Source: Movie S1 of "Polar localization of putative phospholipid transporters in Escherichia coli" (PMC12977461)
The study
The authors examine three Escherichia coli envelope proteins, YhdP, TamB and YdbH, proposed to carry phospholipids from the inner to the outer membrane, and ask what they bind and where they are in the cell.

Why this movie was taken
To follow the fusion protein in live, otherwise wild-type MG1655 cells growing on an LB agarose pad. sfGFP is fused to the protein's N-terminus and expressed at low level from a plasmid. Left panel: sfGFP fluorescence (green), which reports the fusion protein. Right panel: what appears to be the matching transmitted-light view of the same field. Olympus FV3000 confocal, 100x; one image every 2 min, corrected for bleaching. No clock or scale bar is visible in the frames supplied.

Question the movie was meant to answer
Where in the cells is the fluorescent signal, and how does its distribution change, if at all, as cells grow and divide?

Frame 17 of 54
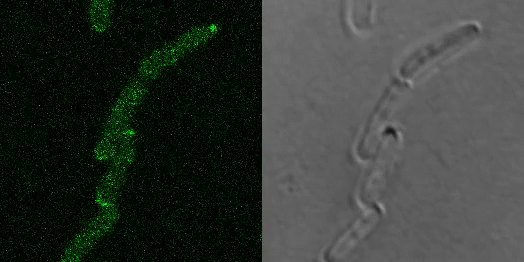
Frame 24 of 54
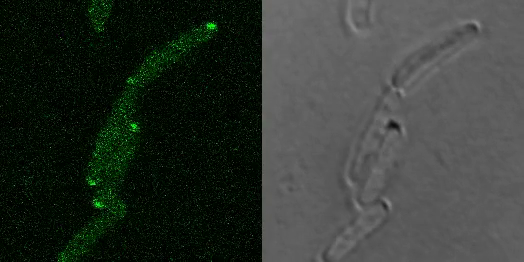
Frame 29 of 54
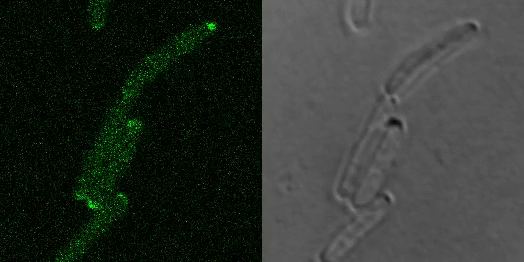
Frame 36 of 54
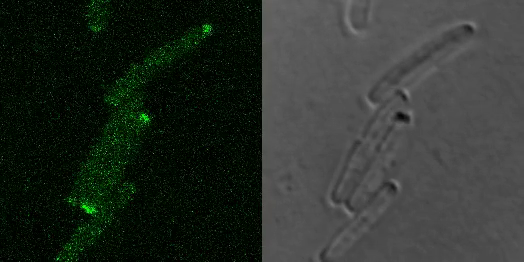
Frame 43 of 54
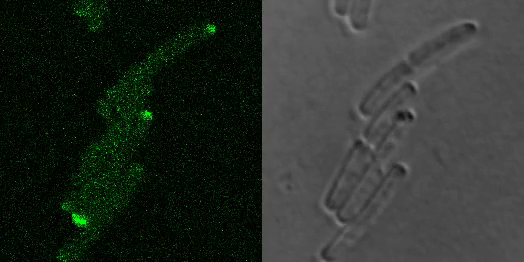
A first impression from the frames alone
Two poles of one cell accumulate the fusion unequally while sharing one pool. Both foci are visible by about frames 14-20 at similar strength. The lower one then keeps growing until its centre saturates, while the upper one levels off at about frames 38-43. That is before the middle cell's own division boundary is clear (about frames 47-50), so the divergence begins while both poles probably still draw on the same diffuse pool. A simple affinity for polar curvature or polar lipid would predict similar poles. Unequal growth suggests cluster size or history sets capture, as in self-seeded growth, or that the poles differ in age. The cell's division history before the movie is unknown.

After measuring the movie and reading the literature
One pole of a bacterium outgrows the other
In one E. coli cell (1 of 1 that could be followed), two end-cap spots of a tagged envelope protein start out alike, but one ends up about twice as bright; part of the gap opens before the cell visibly divides and most of it during or after, and the movie cannot say why.

What could not be tested comes first: whether the poles shared one pool (no photobleaching), how old each pole is, whether the cell is tilted (no z-stack), and the true law of growth (the movie is histogram-matched and clipped). The cause is therefore open.

What is seen is 1 cell with 2 poles. The lower spot is visible first, at frames 8-13, the upper by about 14. At frames 14-20 they are alike in net signal (4451 and 4079); by 49-54 the lower holds about twice as much (16027 and 8375). A rank measure that ignores rescaling agrees: 26.5 and 26.8 pixels at 14-17, 129 and 54 at the end. In 3-frame blocks the lower spot is larger in every block from frame 20 on, at three radii. Diffuse signal is similar near both ends. Against this, clipped small-disc values show no gap, and within frames 22-36 the gap does not widen significantly.

The reader's timing is partly right. A modest gap precedes any visible boundary, but the upper spot levels off at frame 37-43, overlapping the first possible constriction at 37-44. Most of the widening is during or after partition.

The reader's self-seeded growth is neither supported nor excluded. Over frames 18-54 a line fits the lower spot better than an exponential, but before partition the widest aperture prefers the exponential by 5 AIC units, and other windows do not decide. One large early spot, at the tip of the upper cell, never grew; two small ones at neighbouring recent poles stayed small. Those two also count against a rule that every new pole fills: of 4 recent poles in the chain, 1 grew strongly, 1 moderately and 2 barely. Pole-by-pole capture is the safest description; why is untested, and a dark body at the upper pole may matter.

None of the 3 sister movies repeats divergence from equal starts. TamB poles stay unequal and YdbH poles become equal; DedD marks septa.

The paper shows this cell in Fig. 2D as sfGFP-YhdP, with both poles arrowed, ending at +48 min. Fig. S4's example cell also looks unequal, unremarked, and Fig. S5 shows that this fusion lengthens cells. The searched text compares no poles. The nearest known result opened is Tsr's bright and dim poles. What remains is one YhdP cell of a known kind.

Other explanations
1. Self-seeded, size-dependent growth: not excluded, about 20% (raised from my first version). For: lower spot appears first and ends largest; 2 of 2 small neighbour spots stay small; before partition (frames 18-42, 12 px) an exponential fits better by 5 AIC units. Against: over 18-54 a line fits better by 16-19 units, but that window spans division; other windows do not decide (-1.5 to 1.8). One larger early spot, the tip of the upper cell, stays at 27-39 pixels all movie; it is in another cell, probably at an old pole.
2. Pole age: about 20%, ages unknown. For: flat tip spot. Against: 2 of 4 recent poles barely fill; the later-appearing upper spot also stops earlier.
3. Partition as sole cause: about 15%. For: plateau at 37-43 overlaps constriction 37-44. Against: lower already larger from frame 20.
4. Display, clipping, tilt, or the dark bright-field body at the upper pole: about 12%. Rank order survives rescaling; tilt and obstruction untested.
5. Neighbour's signal in the lower spot: about 3% for late frames (neighbours -38 to 2763 units against 16000); possible up to about frame 24 when the sister pole is adjacent.
Rivals 1 and 2 are sub-cases of local capture.

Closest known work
Nearest opened: PMC5957405 (passages): E. coli Tsr-Venus, bright old pole and dim new pole, with faster recovery at the old one. Same: two poles of one cell accumulate an inner-membrane protein unequally. Left as new: the same kind of inequality for YhdP, from near-equal starts, in 1 cell, pole ages unknown.
PMC12977461 (source, opened): same cell and spots; no comparison of the two poles' growth.
PMC6202326 (opened, passages): chemoreceptor clusters nucleate at new poles, with an initial linear growth regime; the passages read do not compare two poles of one cell.
PMC5776091 and PMC3636022 (abstracts only): EI polar clusters; aggregates at old poles.

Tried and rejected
My earlier claim that linear growth rules out size-set capture: withdrawn, since the fit depends on window and radius. My new-pole filling window: withdrawn as a rule, since 2 of 4 recent poles barely fill. Gaussian fits hit bounds. Early track jumped to a neighbour pole, values discarded. Small-disc capped intensities uninformative. Automatic septum detection before frame 45 not used. New-pole tracks in s0003 merged, not used. Swapped fusion identity rejected by Fig. 2D.

